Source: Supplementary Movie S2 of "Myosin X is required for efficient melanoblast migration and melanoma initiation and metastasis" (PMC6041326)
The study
The authors use Myo10 knockout mice, a mouse melanoma model, and cultured mouse melanoblasts and melanoma cells to ask what Myo10, an actin-based motor protein, does in cell migration and in melanoma.

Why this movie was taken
To follow Myo10 and actin together in a live cell migrating in 3D. A B16F1 mouse melanoma cell, without Myo10 knockdown, is embedded in a 3D collagen matrix (collagen not labelled). It co-expresses GFP-Myo10 (green) and mCherry-Lifeact, which labels actin filaments (red). The single panel is the merged version of Movie S1. Confocal imaging; each frame is a maximum projection of 17 slices 0.5 µm apart (8 µm depth). Frames are 5 min apart. The paper states a 30 min recording, but this file has about 11 frames, so the total duration is uncertain; no clock is visible in the frames supplied. Scale bar 10 µm.

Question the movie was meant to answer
Where are Myo10 and actin in a melanoma cell in 3D collagen, and how do their distributions and the cell's shape behave over time?

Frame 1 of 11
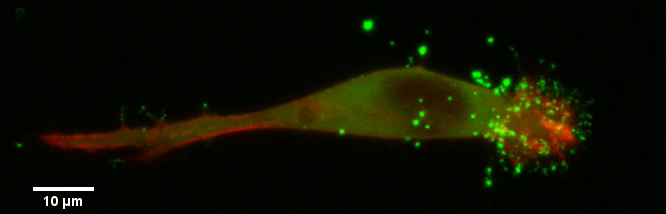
This B16F1 melanoma cell is polarised along one axis, with its actin machinery and Myo10 concentrated at one end. It stretches about 90 µm through the collagen, from a thin process through a swollen body, where a dim oval marks the nucleus, to a bushy, actin-rich end. That end is probably the leading front, though one frame cannot show direction.

In other cells, Myo10 walks toward the barbed ends of bundled actin and so gathers at filopodium tips. Its tail can bind PIP3 and integrins, linking tips to membrane signalling and matrix adhesion. The movie asks whether it behaves this way in 3D, and how stable the pattern is.

Here, GFP-Myo10 puncta crowd the bushy end, many a few micrometres beyond the densest Lifeact signal, as expected for tips of radiating filopodia whose thin shafts label weakly. Puncta lying over the cell may be tips pointing up or down, flattened by the projection, or internal clusters. Diffuse Myo10 in the body suggests a cytoplasmic pool. Actin lines the edges of the thin process, probably as contractile or supporting cortex, and a few fine side projections there carry Myo10 spots. One large spot off the body, above the nucleus, sits at the end of a faint Lifeact shaft rooted in the cell edge, so it is a tethered tip. The other isolated spots could be tips of unseen filopodia or membrane left behind.

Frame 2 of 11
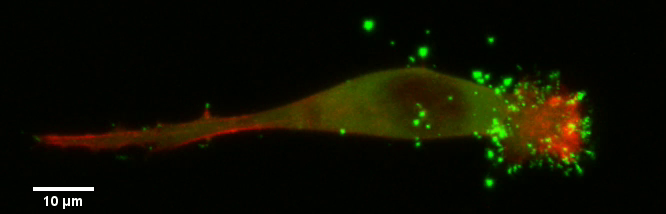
The cell is rebuilding and advancing its actin-rich end, so this end is the active protrusive zone. The Lifeact signal, previously densest in an oblique wedge, now forms a broader band just behind the outer margin, and its edge has gained about 1.5 to 3 µm, probably through new assembly there along with loss of older filaments. The outermost GFP-Myo10 puncta have barely moved, so actin is filling the ground that Myo10 tips already occupied. Myo10 has rearranged too, with short radial streaks and clusters now fringing the band. Few individual puncta there can be matched, as expected if filopodia turn over within minutes; 5 min sampling cannot separate regrowth from tip movement.

By contrast, the large puncta at the neck and the isolated spots off the cell barely move. This favours material held in the matrix, or long-lived adhesions, over exploring tips. The thin process has lost a side branch and several fine Myo10-tipped projections, suggesting local retraction, but its end is still anchored. The nucleus has not advanced, though the body's rear taper has narrowed and drawn forward by roughly 1 µm.

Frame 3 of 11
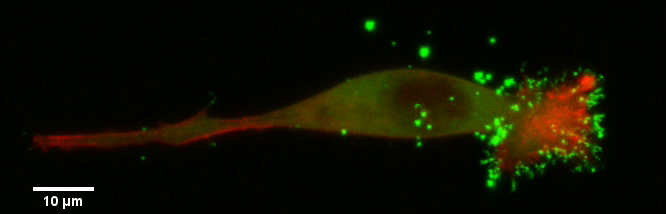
The front is now spreading outward, extending roughly 2 µm beyond its previous forward margin while the nucleus and neck hold position, so the cell is lengthening rather than moving as a whole. Only the rear taper of the body follows, drawing forward by another 1 µm or so as the far end of the process stays put. Protrusion is uneven: the broad Lifeact band has broken up, leaving a compact actin knob at one forward corner, and a fainter actin lobe reaches sideways and back near the neck. Probably assembly is being concentrated in a few competing protrusions, though a local fold stacked by the projection could also make the knob look dense.

GFP-Myo10 has moved outward with the margin as a dense fringe of small clusters and streaks, which fits filopodial tips being continually renewed or carried ahead as actin fills in behind. The knob itself carries little Myo10, so Myo10 does not simply mark dense actin. Large neck puncta again stay fixed, strengthening the case for anchored material. On the thin process, a Myo10-tipped side projection has broadened at its base, so this region can still protrude.

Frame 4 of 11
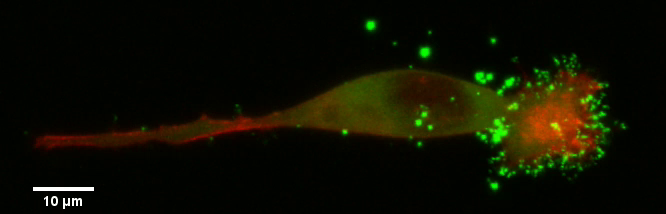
The front is redistributing its protrusions instead of committing to one. The compact actin knob has gone within 5 min, and a broader, fainter actin lobe now occupies that corner; its GFP-Myo10 fringe reaches about 2 µm farther sideways, while the Lifeact edge itself has hardly moved that way. Probably the dense network spread or disassembled as Myo10-tipped filopodia extended ahead, so the knob was not a lasting leading tip. The actin lobe reaching back near the neck has meanwhile withdrawn, while a large Myo10 spot beside it stays put, again suggesting anchored or shed material.

Along the forward edge, Myo10 puncta still lie ahead of most Lifeact signal, and a few reach about 3 µm beyond the earlier fringe, probably on new or longer filopodia. A bright Myo10 cluster now overlies the central actin; it could be gathered tips above or below the cell, or internal material carried rearward.

On the thin process, the broad-based projection has collapsed to a low bump, so its protrusion was brief. The nucleus still has not advanced, but the rear taper of the body has drawn forward by about another 1 µm, so the body is shortening from behind.

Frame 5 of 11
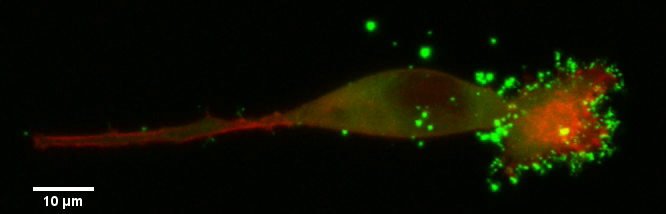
The front is now advancing as two competing lobes. The actin lobe that spread at the forward corner has extended roughly 2 to 3 µm farther, a second lobe pushes forward beside it, and the margin between them lags as a notch. The cell may be splitting its protrusion around an obstacle, perhaps a collagen fibre, but the unlabelled matrix leaves this a guess. GFP-Myo10 puncta rim both lobes and line the notch, so the tip population follows the margin as it changes shape. The few puncta farthest ahead last time no longer stand apart; their filopodia either retracted or were overtaken.

Lifeact has become denser in the central front, where the Myo10 cluster has compacted, brightened and shifted about 1.5 µm forward. That argues against the rearward transport I suggested; merging tips above or below the cell, or an internal aggregate, both remain possible.

The nucleus and neck puncta essentially hold still, while the rear taper draws forward by a further 1 to 2 µm. On the thin process, the low bump has narrowed to a fine spike. Actin is brighter where the process joins the retreating body, possibly cortical contraction squeezing the body forward or new assembly in the vacated process.

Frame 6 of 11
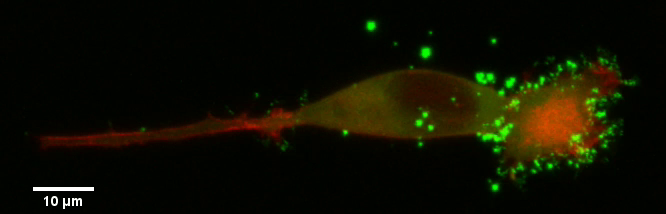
The cell has opened a second protrusive site where the thin process meets the body. Actin there has swollen into short, blunt outgrowths on both sides, with new GFP-Myo10 puncta lying up to about 3 to 4 µm out, as expected for tips of fresh filopodia. The earlier brightening was therefore at least partly actin assembly for protrusion, though the body's rear taper has also drawn forward by about 1 µm here, so contraction may be acting as well. The outgrowths appear just behind the withdrawing body. Meanwhile the far end of the process has drawn in by about 1 µm, while the nucleus stays put.

At the front, the corner lobe has gained roughly 1 µm of Lifeact edge, and its Myo10 puncta reach about 2 µm farther, one streak standing well ahead of the faint actin. The neighbouring lobe did not advance and the notch persists. The bright Myo10 cluster has moved another 2 µm or so forward and sideways and loosened, leaving the dense central actin in place. The two are therefore not rigidly linked, and clustered tips or internal cargo both remain possible.

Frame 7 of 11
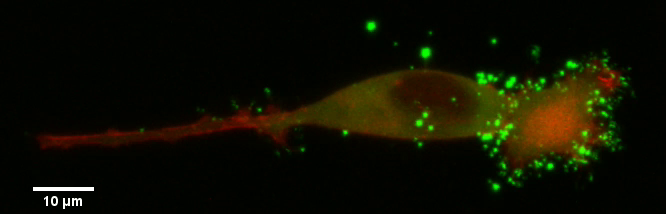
The second protrusive site is spreading along the thin process. Its blunt actin outgrowths have been remodelled: a longer pointed one now projects from one side near the body, while ragged actin bumps and new GFP-Myo10 puncta appear several micrometres farther toward the far end. Probably assembly is starting at fresh sites along the process as earlier filopodia retract. The far end has hardly moved since it drew in, and the body's rear taper has almost paused, so this burst of protrusion goes on without further shortening.

At the front, the corner lobe has stopped gaining ground. Its Lifeact signal has condensed into short, bright streaks, perhaps bundled filaments or a fold, still surrounded by Myo10 puncta. The dense central actin is dimmer and more diffuse, and the nearby Myo10 cluster has separated into discrete spots, one nearer the margin. A new Myo10 cluster lies about 4 to 5 µm off the neck-side edge, either long filopodial tips or shed material. The nucleus still holds position.

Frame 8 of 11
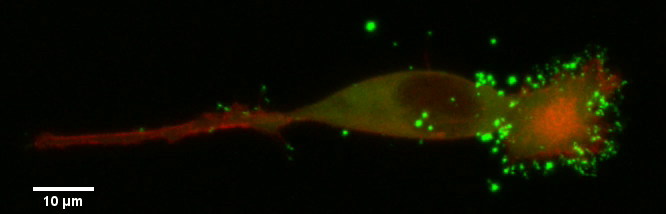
The front is reorganising its actin without gaining ground, while the body begins to follow. The condensed streaks in the corner lobe have dispersed into broader, fainter Lifeact signal, while actin has strengthened along the neighbouring forward margin and lower flank. The streaks were therefore a brief state, probably bundles or folds that came apart as assembly spread along the edge. GFP-Myo10 puncta still fringe this margin, and near the lower forward corner they form short chains and streaks beyond most of the Lifeact, as expected for thin filopodia. Central actin has become compact and somewhat brighter again.

The large, tethered Myo10 spot above the nucleus has vanished, although its Lifeact shaft, faint before, now points clearly toward its place. The tip may have lost its Myo10, shed it, or left the imaged depth. A smaller fixed spot on the opposite edge of the body has faded too.

On the thin process, the pointed outgrowth has thinned and the junction with the body has narrowed, so that protrusive burst is subsiding there, while Myo10-tipped bumps persist farther along. The rear taper has moved forward by about 1 µm and the nucleus, still until now, by a similar distance, against matrix-fixed spots.

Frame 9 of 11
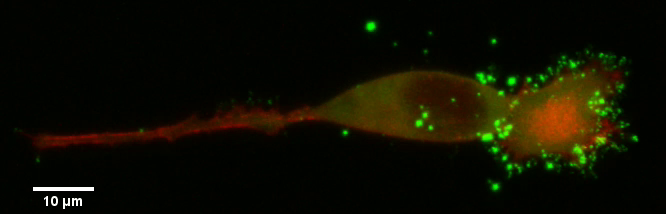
The cell has moved its strongest protrusion to the lower forward flank, where Lifeact has gained about 2 µm and a GFP-Myo10 cluster now sits about 3 µm beyond the previous fringe. Just behind it, Myo10 clusters have enlarged and brightened, one overlapping a strengthened Lifeact streak; probably filopodial tips are converging or Myo10 is loading onto newly bundled actin. In the upper corner lobe, Lifeact has faded while Myo10 puncta persist around it, so tip material can outlast dense actin behind.

The rear taper of the body has drawn forward by a further 1 to 1.5 µm, and the nucleus has shifted almost 1 µm the same way, continuing its slow translocation. Neck puncta stay put, so this is not whole-field drift. Myo10 spots lying over the nucleus also stay put, so the nucleus slides past them; they are probably held at the cell surface or matrix rather than carried inside.

The spike above the nucleus is no longer visible, but a dim Myo10 spot has reappeared within a fraction of a micrometre of the vanished one, so that site has been retained, on an unseen shaft or as a remnant. On the thin process, the pointed outgrowth has collapsed, while faint Myo10 puncta appear at its far end, so small protrusions continue there.

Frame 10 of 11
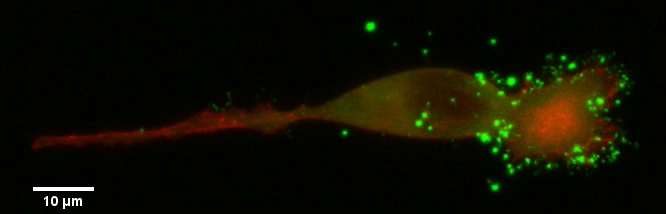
The front is keeping both lobes alive by rebuilding their actin, with little net gain. In the upper corner lobe, Lifeact has returned as a narrow rim along the forward margin, so the fading I noted was turnover rather than collapse. In the lower lobe, actin spreads into a ragged fan with a pointed streak, but the GFP-Myo10 cluster that led it has dimmed into scattered faint puncta, probably because its filopodia retracted or broke up.

Beside the notch, a group of many Myo10 puncta is now one large spot with a few small neighbours, which favours coalescence, whether of tips or internal aggregates. The Myo10 patch on the lower actin streak has shrunk, so that association was brief. The spot above the nucleus has brightened in place, so Myo10 is reloading there or settling back into the imaged depth.

The rear taper has drawn forward by less than 1 µm and the nucleus has barely moved, so translocation has slowed for this interval. The faint puncta at the thin process's far end are gone, while Myo10-tipped spikes persist midway along it, where actin has broadened.

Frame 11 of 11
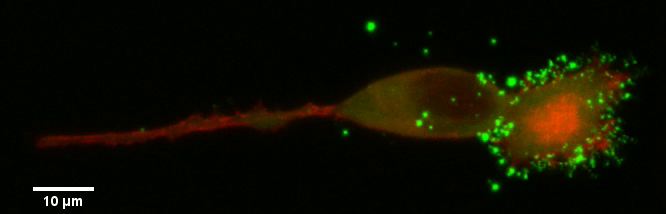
The cell is moving its body forward while the front pushes unevenly. The rear taper has drawn forward by another 2 µm or so, leaving a thinner, actin-rich junction with the process, which suggests cortical contraction moving cytoplasm forward. The nucleus has advanced by about 1 µm with it and now stands roughly 4 µm ahead of its starting place, relative to matrix-fixed spots. The process's far end stays nearly fixed, so body and nucleus are translocating while the rear anchor holds; whole-cell migration is not complete.

In the upper corner lobe, the Lifeact rim has become patches reaching about 1 µm farther forward, with GFP-Myo10 puncta ahead of them. Myo10 puncta also crowd the upper flank and form short radial streaks along the lower one, probably filopodia. The large Myo10 spot beside the notch has given way to smaller, dimmer spots, so the coalescence was reversible, which argues against a stable aggregate. Central actin has brightened without comparable Myo10 enrichment.

Midway along the process, Lifeact-positive spikes remain, but most of their Myo10 puncta have gone. Large neck puncta still hold position, contrasting with the changing front fringe.

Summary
This melanoma cell spreads an actin-rich front into the collagen, fringed by Myo10, while its body follows slowly ahead of an anchored thin process. Times assume 5 min per frame (0–50 min), although the paper gives 30 min.

At 0 min, GFP-Myo10 puncta already lie beyond the dense Lifeact at the front, as expected for filopodial tips. By 15–25 min the front splits into competing lobes, and from 25 min a burst of protrusion spreads along the thin process. Actin patches and Myo10 clusters rearrange between frames, yet the fringe persists. The forwardmost Lifeact edge gains about 8 µm and the Myo10 fringe about 6 µm, nearly all in the first 25 min, and the projected area of the front more than doubles.

The rear taper draws forward from the first interval, at about 1 µm per frame, reaching roughly 10 µm by 50 min, probably by cortical contraction. The nucleus stays nearly still until 30 min, then advances, ending about 4 µm forward. Front spreading thus comes before nuclear movement. The far end of the process barely moves, so the cell lengthens, with partial body translocation.

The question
The movie answers this partly. Myo10 is concentrated in puncta around the front margin, mostly ahead of dense actin, with a diffuse pool in the body and a few puncta on side spikes of the thin process (frames 1, 4, 6, 11). Actin is dense in the central front, patchy at the edge and cortical along the process. The front fringe is persistent as a pattern but changeable in detail, and cell shape shifts by lobe formation, process spikes (frames 4–6, 9–11) and steady rear narrowing (all frames).

Filopodial shafts are rarely resolved in the merge, depth is flattened, and 5 min sampling misses tip motion. One cell without a knockdown comparison cannot show that Myo10 drives protrusion.

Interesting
1. Some large Myo10 spots stay fixed, within about 0.2 µm, while the cell moves. Spots lying over the nucleus do not follow its 4 µm advance, so they are probably held at the cell surface or matrix. One beside the rear body at 0 min lies off the cell by 50 min. Another, above the nucleus, sits on a faint Lifeact shaft, vanishes at 35 min and reappears at the same site. In other cells, active integrins gather at Myo10-positive filopodium tips [PMC8456781], so these may be adhesive tips or their remnants. Confidence that they stay fixed is high; their identity is uncertain. Test with a membrane marker, labelled collagen and integrin staining.

2. The central front holds dense actin with little matching Myo10, especially at 25 and 50 min. Lifeact there is about 2 to 3 times the body level, while diffuse Myo10 is only modestly higher than in the body. Myo10 may favour particular filament arrangements, such as bundled, barbed-end-out filaments, over dense actin generally. The mismatch is clear, though projection could contribute; the explanation is a guess. Test with individual optical slices, Arp2/3 inhibition and fascin labelling.

3. The nucleus nears a narrow neck flanked by stationary Myo10 spots. The neck could be a collagen pore, with the spots marking adhesions there. Confidence is low. Test with collagen reflection imaging, a nuclear marker, paxillin and myosin II inhibition.

